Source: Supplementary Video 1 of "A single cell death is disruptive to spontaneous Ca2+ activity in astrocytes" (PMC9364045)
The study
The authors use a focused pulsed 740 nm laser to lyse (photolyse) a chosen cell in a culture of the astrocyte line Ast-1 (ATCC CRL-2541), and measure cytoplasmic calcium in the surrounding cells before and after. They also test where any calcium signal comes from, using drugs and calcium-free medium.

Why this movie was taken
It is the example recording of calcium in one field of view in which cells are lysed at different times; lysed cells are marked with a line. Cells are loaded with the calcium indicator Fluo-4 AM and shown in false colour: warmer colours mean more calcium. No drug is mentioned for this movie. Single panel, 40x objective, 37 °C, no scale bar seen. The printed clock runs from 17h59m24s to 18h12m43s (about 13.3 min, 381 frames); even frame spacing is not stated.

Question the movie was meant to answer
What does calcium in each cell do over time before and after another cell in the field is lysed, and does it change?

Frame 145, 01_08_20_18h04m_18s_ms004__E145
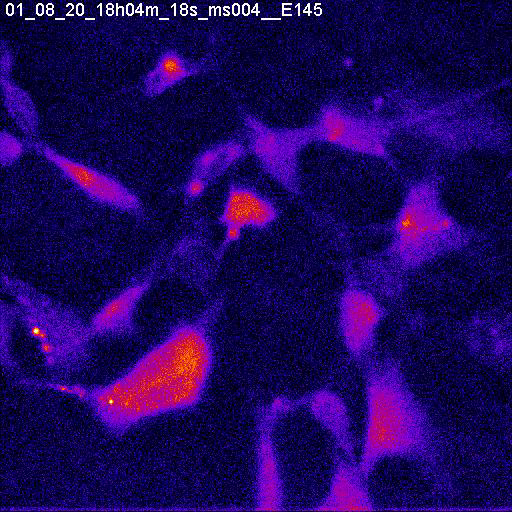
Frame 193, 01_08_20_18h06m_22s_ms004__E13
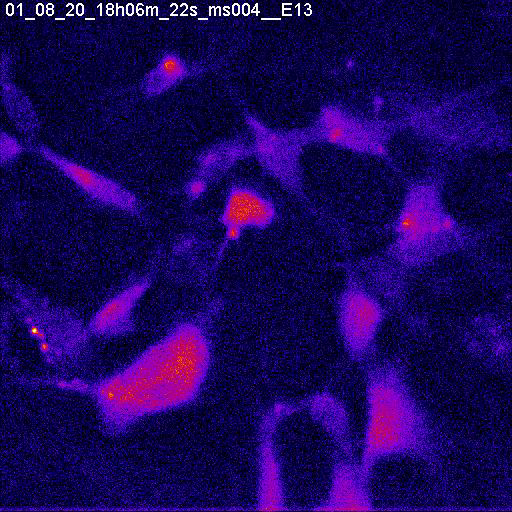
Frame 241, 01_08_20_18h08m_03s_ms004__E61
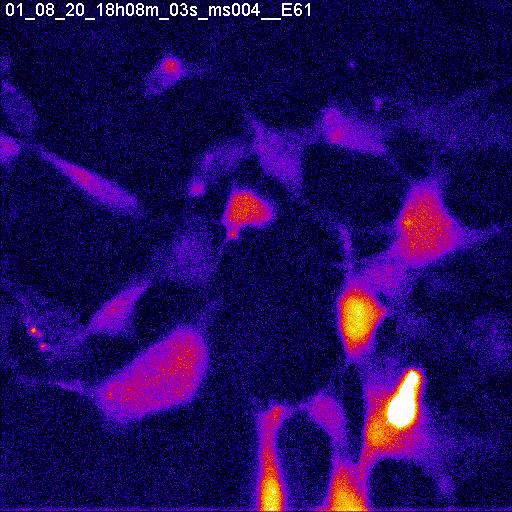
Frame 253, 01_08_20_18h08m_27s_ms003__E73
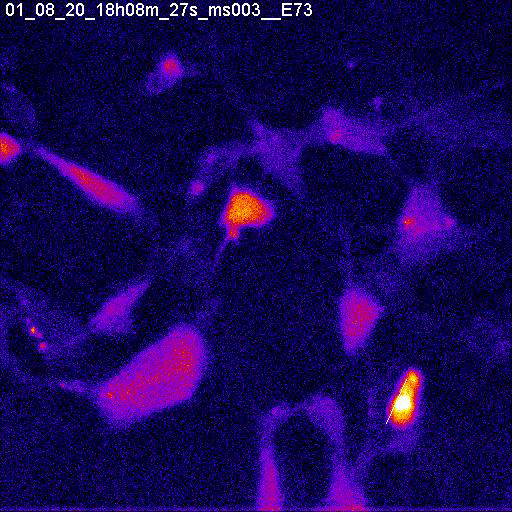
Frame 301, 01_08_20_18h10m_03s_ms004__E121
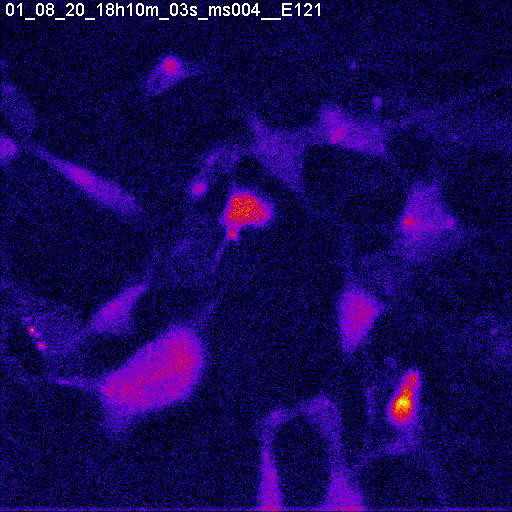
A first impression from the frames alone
Resting signal in the strongest responder slowly rises after the first lysis while its neighbours fade. After its saturating response at frame 66 this cell settles to a lower level (frames 77-97). It then appears to brighten gradually through frames 142-239, before the second lysis, and it ends brighter than almost every other survivor. The large lower-left, oval and left spindle cells dim over the same time. Bleaching should lower every cell, so the corrected rise could be larger than it looks. The early start points to the first lysis or to this cell's own state rather than to the second lysis. Possible causes are sustained store-operated entry, weakened extrusion, early stress, cell rounding that thickens the soma, or continued de-esterification of dye.

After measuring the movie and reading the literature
One astrocyte resists fading; lysis link unproven
One astrocyte's calcium-dye glow stayed almost level for 11 minutes while 15 of 17 measured regions lost 17-57% before the second kill, but whether this began with the first cell's death, and whether it is calcium or dye, could not be settled.

The first reader saw a central triangular astrocyte brighten slowly after a neighbour was killed, while other cells faded. The decisive tests of cause (ratiometric dye, a no-lysis field, entry block, a second movie) cannot be run here, so I can test only the pattern and its timing.

The contrast is real. Between frames 80-95 and 220-236, 15 of 17 hand-drawn regions fell to 43-83% of their signal; two held, the triangle (103%) and the core of the second victim, then still alive (104%). The triangle's absolute rise is small: +5.3% by frames 161-180, a 4.2% drop across a 29-second recording pause, then about +1 to +2.4% until the second lysis, after which it settles lower and climbs 2.6%. 'Holds while others fade' is accurate; 'gradually brightens through frame 239' is not. Nor can it be called the strongest responder: three cells clip at the display ceiling, and this one has the smallest relative area of them.

Did the first lysis start it? The evidence is split. Against four quiet cells, the triangle lost ground over frames 20-40, then gained 0.28% per frame over frames 40-58, before the lysis, close to the 0.35% afterwards; control comparisons in that window stayed within 0.15%. But over frames 22-58 as a whole the gain is only 0.10 +/- 0.06. A simple hinge fit dates the change to frame 82, after the lysis; allowing a step at the lysis moves it to frame 40. My first impression that fading had stopped by frames 45-59 fails, because control cells vary as much there.

Rounding contributes little: the soma shrinks by 5% before the second lysis and 9% by the end, but its integrated light is largely preserved. Slight defocus is shared with fading cells.

That leaves calcium or dye. A raised resting level would fit the small second response (peak/base 1.9 against 3.1 and 3.7 in two similar cells), but a later, weaker stimulus would too, and some fading regions show the same ratio. Only one of the three clipped cells held its level. In the paper's Fig. 2C, several BAPTA-loaded cells drift upward although BAPTA abolished the lysis transient.

The paper neither mentions nor plots a held baseline like this and describes no bleaching correction. The nearest work, from the same group, reports return to baseline within two minutes; ATP-evoked store-operated tails in human astrocytes last about a minute.

I infer an ordinary cell-to-cell dye-baseline difference as most likely. A lysis-triggered calcium shift stays possible but unproven. Interest is low.

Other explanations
1) Lysis-triggered lasting calcium elevation, by store-operated entry or weak extrusion (about 23%). For: the hinge without a step starts at frame 82; triangle/lower-left slope 0.002 +/- 0.022 over frames 1-60 and 0.326 +/- 0.009 over 78-180; second response proportionally small (peak/base 1.88 against 3.05 in oval and 3.71 in left small). Against: relative gain before lysis at frames 40-58 and a hinge at frame 40 once a step is allowed; of three cells that clipped at lysis 1, only 1 held its level; the second response peaks late (frame 248 against 241-243), so a weaker stimulus fits too, and other regions also have ratios near 1.9 (top-mid 1.91, curved 1.95) while fading.
2) Rounding or thickening as sole cause (about 8%). For: area shrinks 5%, then 9%; the right edge retreats; the right half gains less than the left. Against: integrated light is held, which thickening alone would not do.
3) Focus or light-dependent change (about 7%). For: edges soften in triangle, lower-left and oval cells; -4.2% step at the pause. Against: the neighbours fall; pause steps are mixed, 0.95-1.06.
4) Display rescaling: rejected, as background and neighbours fall smoothly.

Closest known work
Nearest: PMC7481337 (passages read). Same group, Ast1 with Fluo-4 and laser lysis; fluorescence in uninjured cells returns to baseline by 2 min. It notes substantial bleaching of the red channel in non-motile cells. Left as new: one cell whose signal stays level for minutes while others fade; its figures were not viewed.
PMC3903030 (passages read): ATP gives human astrocytes a fast release, then a Gd-sensitive store-operated phase decaying in about 49-59 s; BzATP gives a slow rise to a sustained plateau. Ratiometric; different stimulus, and a much shorter ATP tail.
PMC7771078 (passages read): after single-cell ablation some cardiomyocytes keep high calcium and retract; non-myocytes show one transient. Different cells.
PMC5585307 (not opened, abstract opening only): store-operated entry in optic nerve glia.

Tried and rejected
Rounding: real but too small. 'Stronger first response predicts less fading' over 16 regions: peak height correlates (0.68; 0.61 without triangle) but so does base brightness (0.64), base-normalised area does not (-0.01), and the display clips. A clean break at lysis: supported by the lower-left ratio and by a hinge without a step, contradicted by the 40-58 slope and by the hinge with a step. My earlier claim that fading had already stopped before lysis, from frames 45-59, is withdrawn: control cells vary as much in that window. Recording pause as a dark test: -4.2% here, mixed elsewhere, not decisive. Uniqueness: rejected.

